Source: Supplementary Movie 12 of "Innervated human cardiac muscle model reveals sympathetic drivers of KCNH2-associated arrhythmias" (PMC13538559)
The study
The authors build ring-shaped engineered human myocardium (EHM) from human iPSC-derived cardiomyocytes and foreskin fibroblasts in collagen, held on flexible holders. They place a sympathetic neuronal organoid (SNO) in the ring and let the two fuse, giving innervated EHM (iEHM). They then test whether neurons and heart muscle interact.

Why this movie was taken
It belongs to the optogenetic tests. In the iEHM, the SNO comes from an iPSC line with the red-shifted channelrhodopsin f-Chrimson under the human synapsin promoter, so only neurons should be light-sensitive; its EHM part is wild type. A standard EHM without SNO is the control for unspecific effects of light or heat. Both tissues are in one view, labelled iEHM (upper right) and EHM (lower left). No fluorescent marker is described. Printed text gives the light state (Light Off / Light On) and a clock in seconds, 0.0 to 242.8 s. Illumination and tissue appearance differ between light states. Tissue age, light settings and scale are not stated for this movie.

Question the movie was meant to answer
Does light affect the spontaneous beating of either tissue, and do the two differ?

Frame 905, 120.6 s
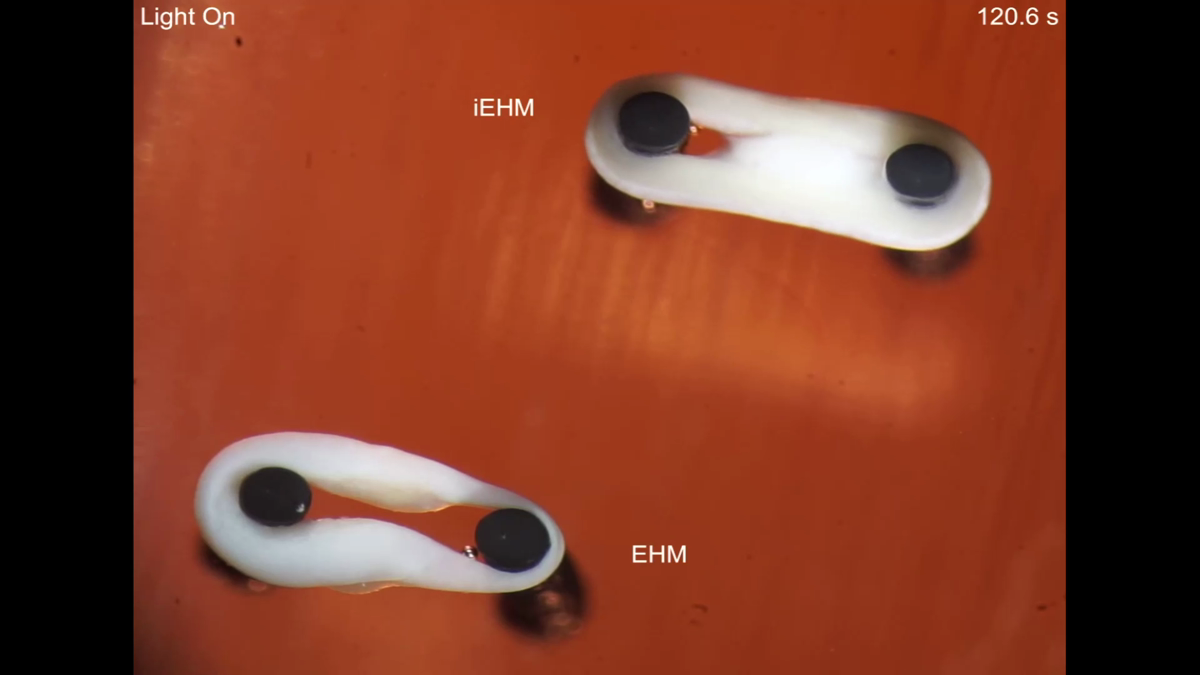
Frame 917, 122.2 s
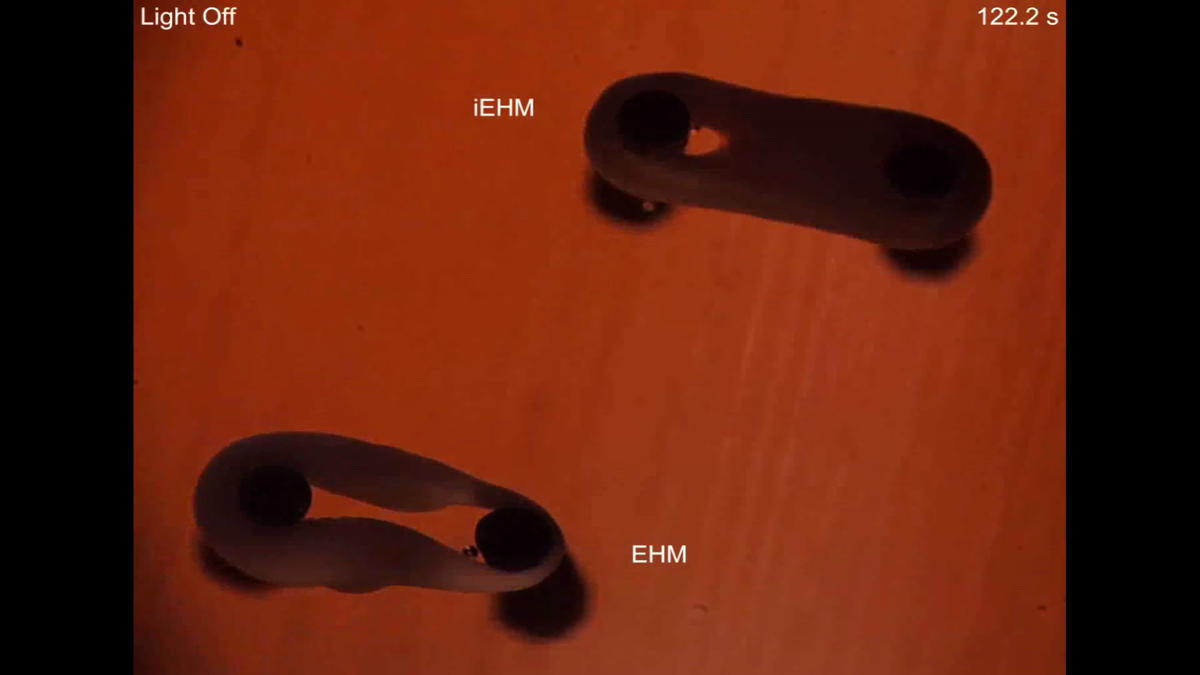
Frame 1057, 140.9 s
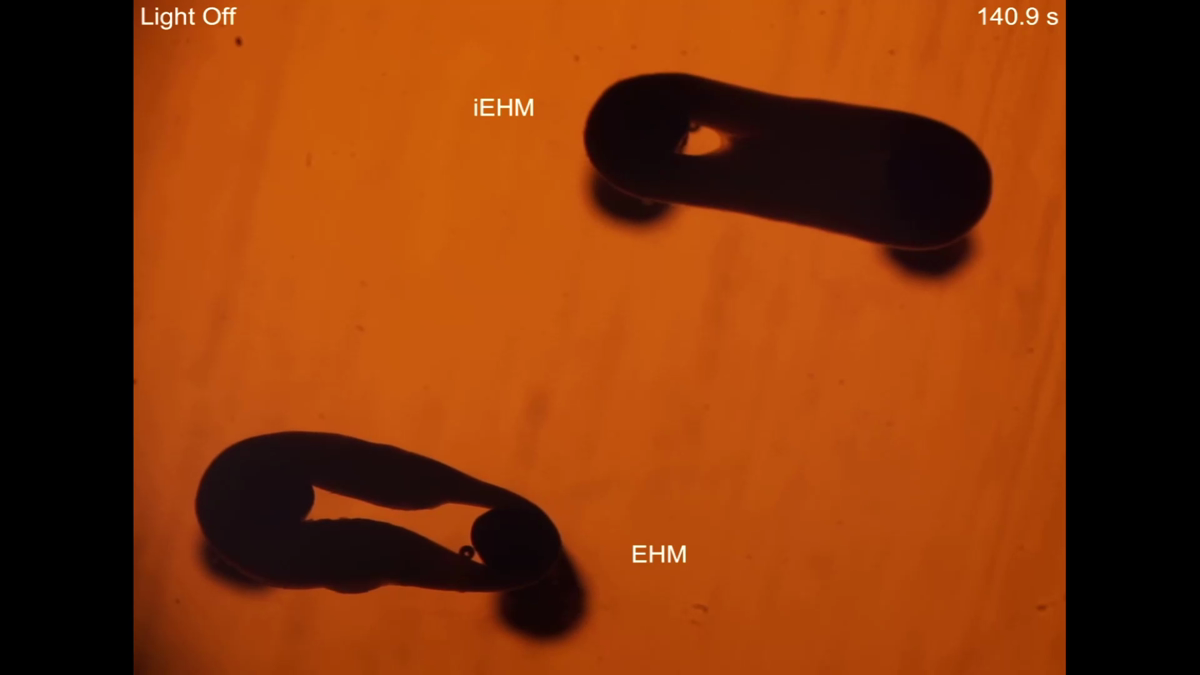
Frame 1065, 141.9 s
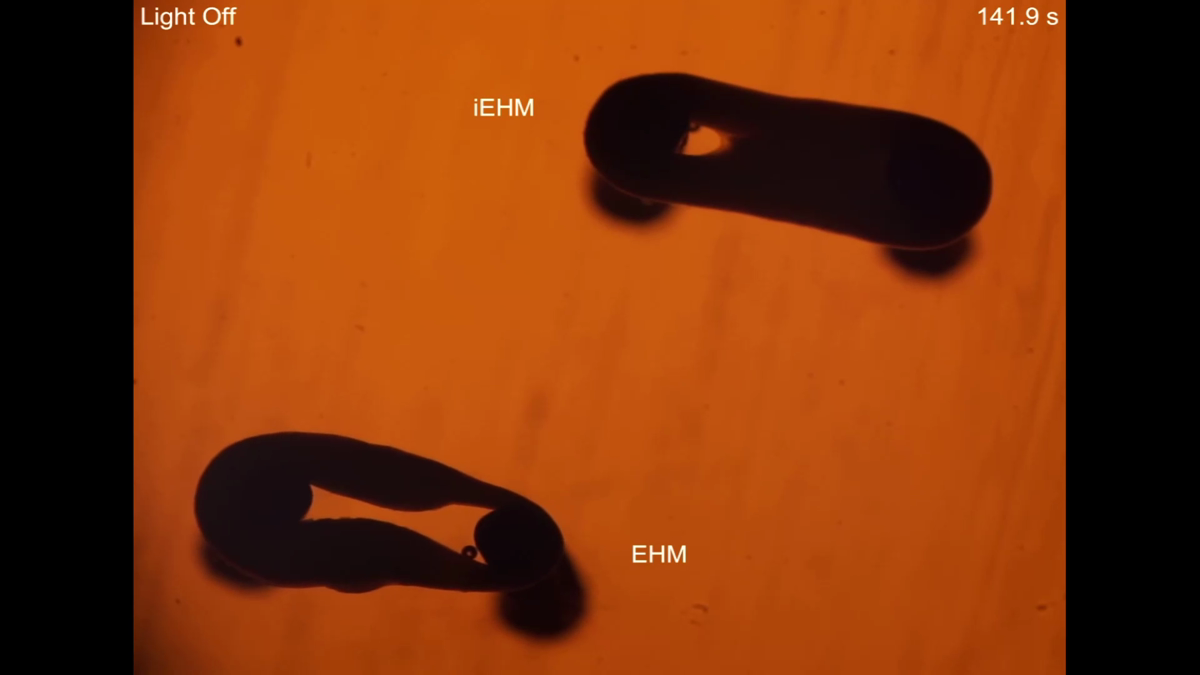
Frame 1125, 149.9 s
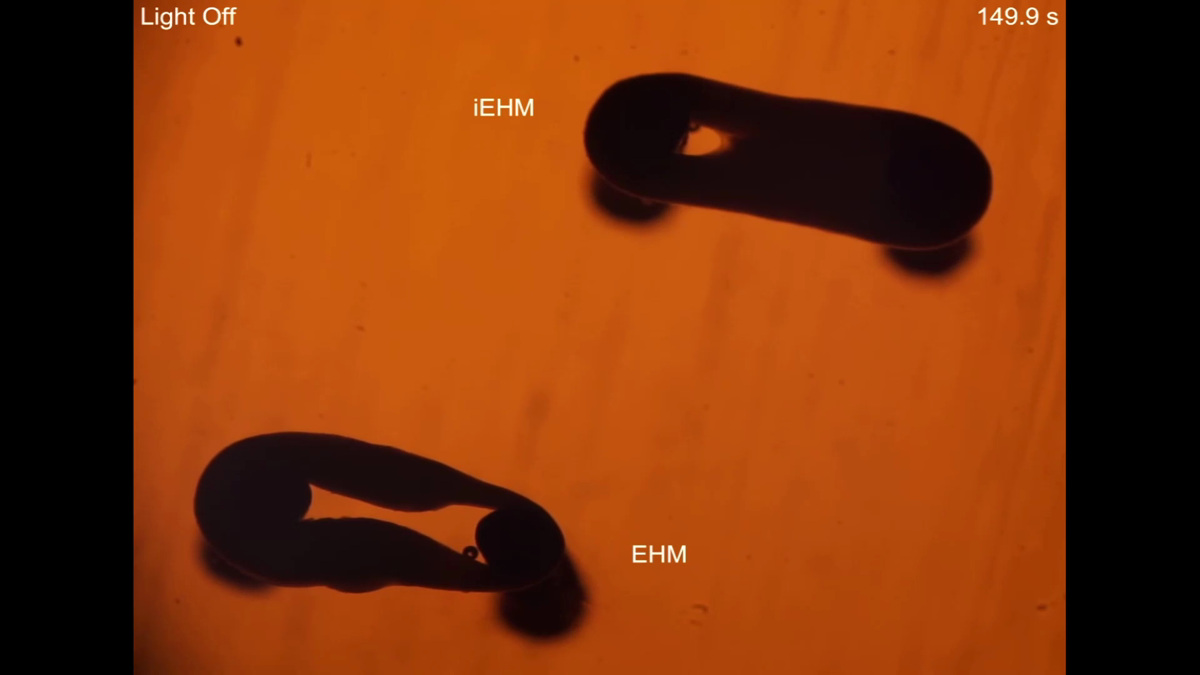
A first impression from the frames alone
Fast pace stops abruptly with light, without even one trailing fast beat. Seen: the iEHM beats about every 3.2 to 3.8 s up to 120.1 s; front light falls between about 121.1 and 121.7 s, and the beat due by about 124 s never comes. Known: sympathetic speeding through cAMP usually decays over many seconds, so a tapering run of beats would be expected. Inference: at least part of the drive may act almost beat by beat, such as fast neuron-to-muscle excitation, local ion changes or unintended opsin in muscle-coupled cells, with cAMP-driven speeding not the whole story. A quick inhibitory rebound could also hide the taper.

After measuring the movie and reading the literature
Innervated heart tissue falls silent when light stops
At the one light-off event filmed (1 of 1, one tissue), the innervated heart ring missed its next fast beat and stayed still for 32 seconds, about four times its earlier resting interval, while the nerve-free ring beside it kept beating; the cause was not tested.

First, the limits. The movie holds one light offset in one innervated ring, and none of the tests that would assign a cause (repeats, blockers with light, voltage, electrical pacing at the same rate) could be run. Main Figure 3, which plots this experiment, was not available to view.

Within that, the reader's observation holds (1 of 1). The innervated ring beat every 3.2-3.8 s, last at 120.1 s. The front light fell from about 121 s and was nearly gone by 122.2 s. The beat due at about 123.7 s did not come. All 10 tracked light-off beats move the tissue edge by 5.1-10.0 px; in the gap it stayed within about 1 px. The plain EHM kept beating (123.8, 132.3, 141.4 s), so the record was not cut. The trackers did make false picks as the lighting changed, but the due time lies after that, and the frames show no contraction.

The reader's window ended too early. The ring stayed still until 152.1 s: 32 s of silence against a resting mean of 7.65 s and a longest resting interval of 9.6 s. The next intervals were 18.1 and 12.3 s. The EHM only slowed gradually, from 6.9 to about 11 s. That shared drift makes the iEHM's excess pause nearer three-fold than four-fold.

This weakens the reader's inference. If drive alone had ended, resting beats should have resumed: a linear phase model gives four to six in the gap, and two to five even with an 18 s underlying interval. Silence suggests the tissue's own rhythm was depressed. Only with that rhythm near zero does the drive need a decay constant below about 1.9-2.8 s; that bound depends on the model and breaks down for small residual rates. A threshold oscillator under slowly falling drive could also stop suddenly. So a fast, beat-by-beat drive is not shown. Overdrive suppression, known after rapid pacing (PMC4332283), fits best at about 45%; an inhibitory after-effect from cholinergic neurons and threshold behaviour remain. The reader had named a rebound as a possible confounder.

Quick stopping also argues only weakly against cAMP: light-driven Gs signalling speeds stem-cell cardiomyocytes at once and reverses faster than drug wash-out, and junctional adrenergic action is described as very fast. Propranolol blocked the nicotine response here, but was not tested with light. At the second onset a beat came within about 1 s but was not clearly early; the first onset is uninformative. Non-cAMP excitation or stray opsin stays open, at about 12%.

The paper's passages I read report the rate increase only. What is left as new is one post-light pause in innervated human engineered muscle, of a known kind.

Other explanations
The rivals overlap, so the figures do not sum to 100%.
1. Fast neuron-to-muscle excitation, or opsin in muscle-coupled cells, as the source of drive: about 15%. For: abrupt stop; beat within 0.5-1 s of the second onset, then 3.2 and 2.2 s. Against: that beat was not clearly early (preceding intervals 32, 18, 12 s and falling); the first onset beat (62.4 s) was due anyway; alone it predicts return to about 8-10 s intervals, not 32 s.
2. Adrenergic drive with fast shut-off plus overdrive suppression: about 40%. For: propranolol blocks the nicotine response in this paper. Against: not tested with light.
3. Inhibitory after-effect, e.g. cholinergic, from co-stimulated neurons: about 20%. For: cholinergic neurons are present and atropine raised iEHM rate slightly. Against: 32 s is long unless release outlasts light.
4. Threshold behaviour with slowly fading drive: about 20%. For: intervals were already lengthening in light (2.4 to 3.6 s) and drift was slowing both tissues.
5. Cooling, lamp heat or disturbance: about 5-10%. Against: EHM shows no pause; but n = 1 and lighting of the two was not identical.
6. Missed beat, splice, exposure artefact: under 3%.
Caveat: 'Light Off' is orange transillumination of unstated spectrum, so not proven dark for f-Chrimson.

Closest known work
Nearest: PMC4332283 (opened, passages): guinea pig ventricles; after rapid pacing stops the first beat is delayed (overdrive suppression), presumed due to membrane hyperpolarisation. Same: delayed first beat after fast beating. Differs: electrical pacing, no neurons. Left as new: a pause of this kind after light-driven neural acceleration of human engineered muscle, seen once.
PMC6426906 (opened): light-activated Gs receptor in stem-cell cardiomyocytes; immediate rate rise, decline during long light, return to baseline about 5 times faster than after isoprenaline (value not in the text read); no pause in the passages read. Shows fast onset does not exclude cAMP.
PMC8438220 (opened, passages; review): very fast heart response to sympathetic photoactivation at junctions, tested with beta-blockers.
PMC7289887 (opened, passages): human sympathetic-like neurons with ChR2 speed cardiomyocytes; propranolol inhibits; no offset analysis seen.
PMC10984094 (opened, passages): sympathetic heart assembloids with ChR2; no offset analysis seen.
PMC7363704 and PMC13464303 (opened, parts): co-cultures, no post-light pause seen.
PMC6486614 (opened, passages): mouse stellate optogenetics; no offset kinetics in passages read.
PMC6360159 (abstract only): optogenetic acetylcholine release slows the heart.

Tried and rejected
Splice or freeze: rejected (EHM beats continue; no duplicate kept frames). Missed beat: rejected (10 of 10 light-off beats move the edge 5.1-10.0 px; nothing comparable in the gap). Light or heat withdrawal in general: the 1 EHM lacks the pause. Whole-image measures failed during lighting changes; edge tracking used instead; its early light-1 picks were unreliable and checked by eye. Fast-onset argument: weak, 1 of 2 onsets uninformative and the other ambiguous. Went against my reading: shared slowing of both tissues (EHM 7 to 11 s), and model bounds turning negative for a residual rate of 1 per 32 s.

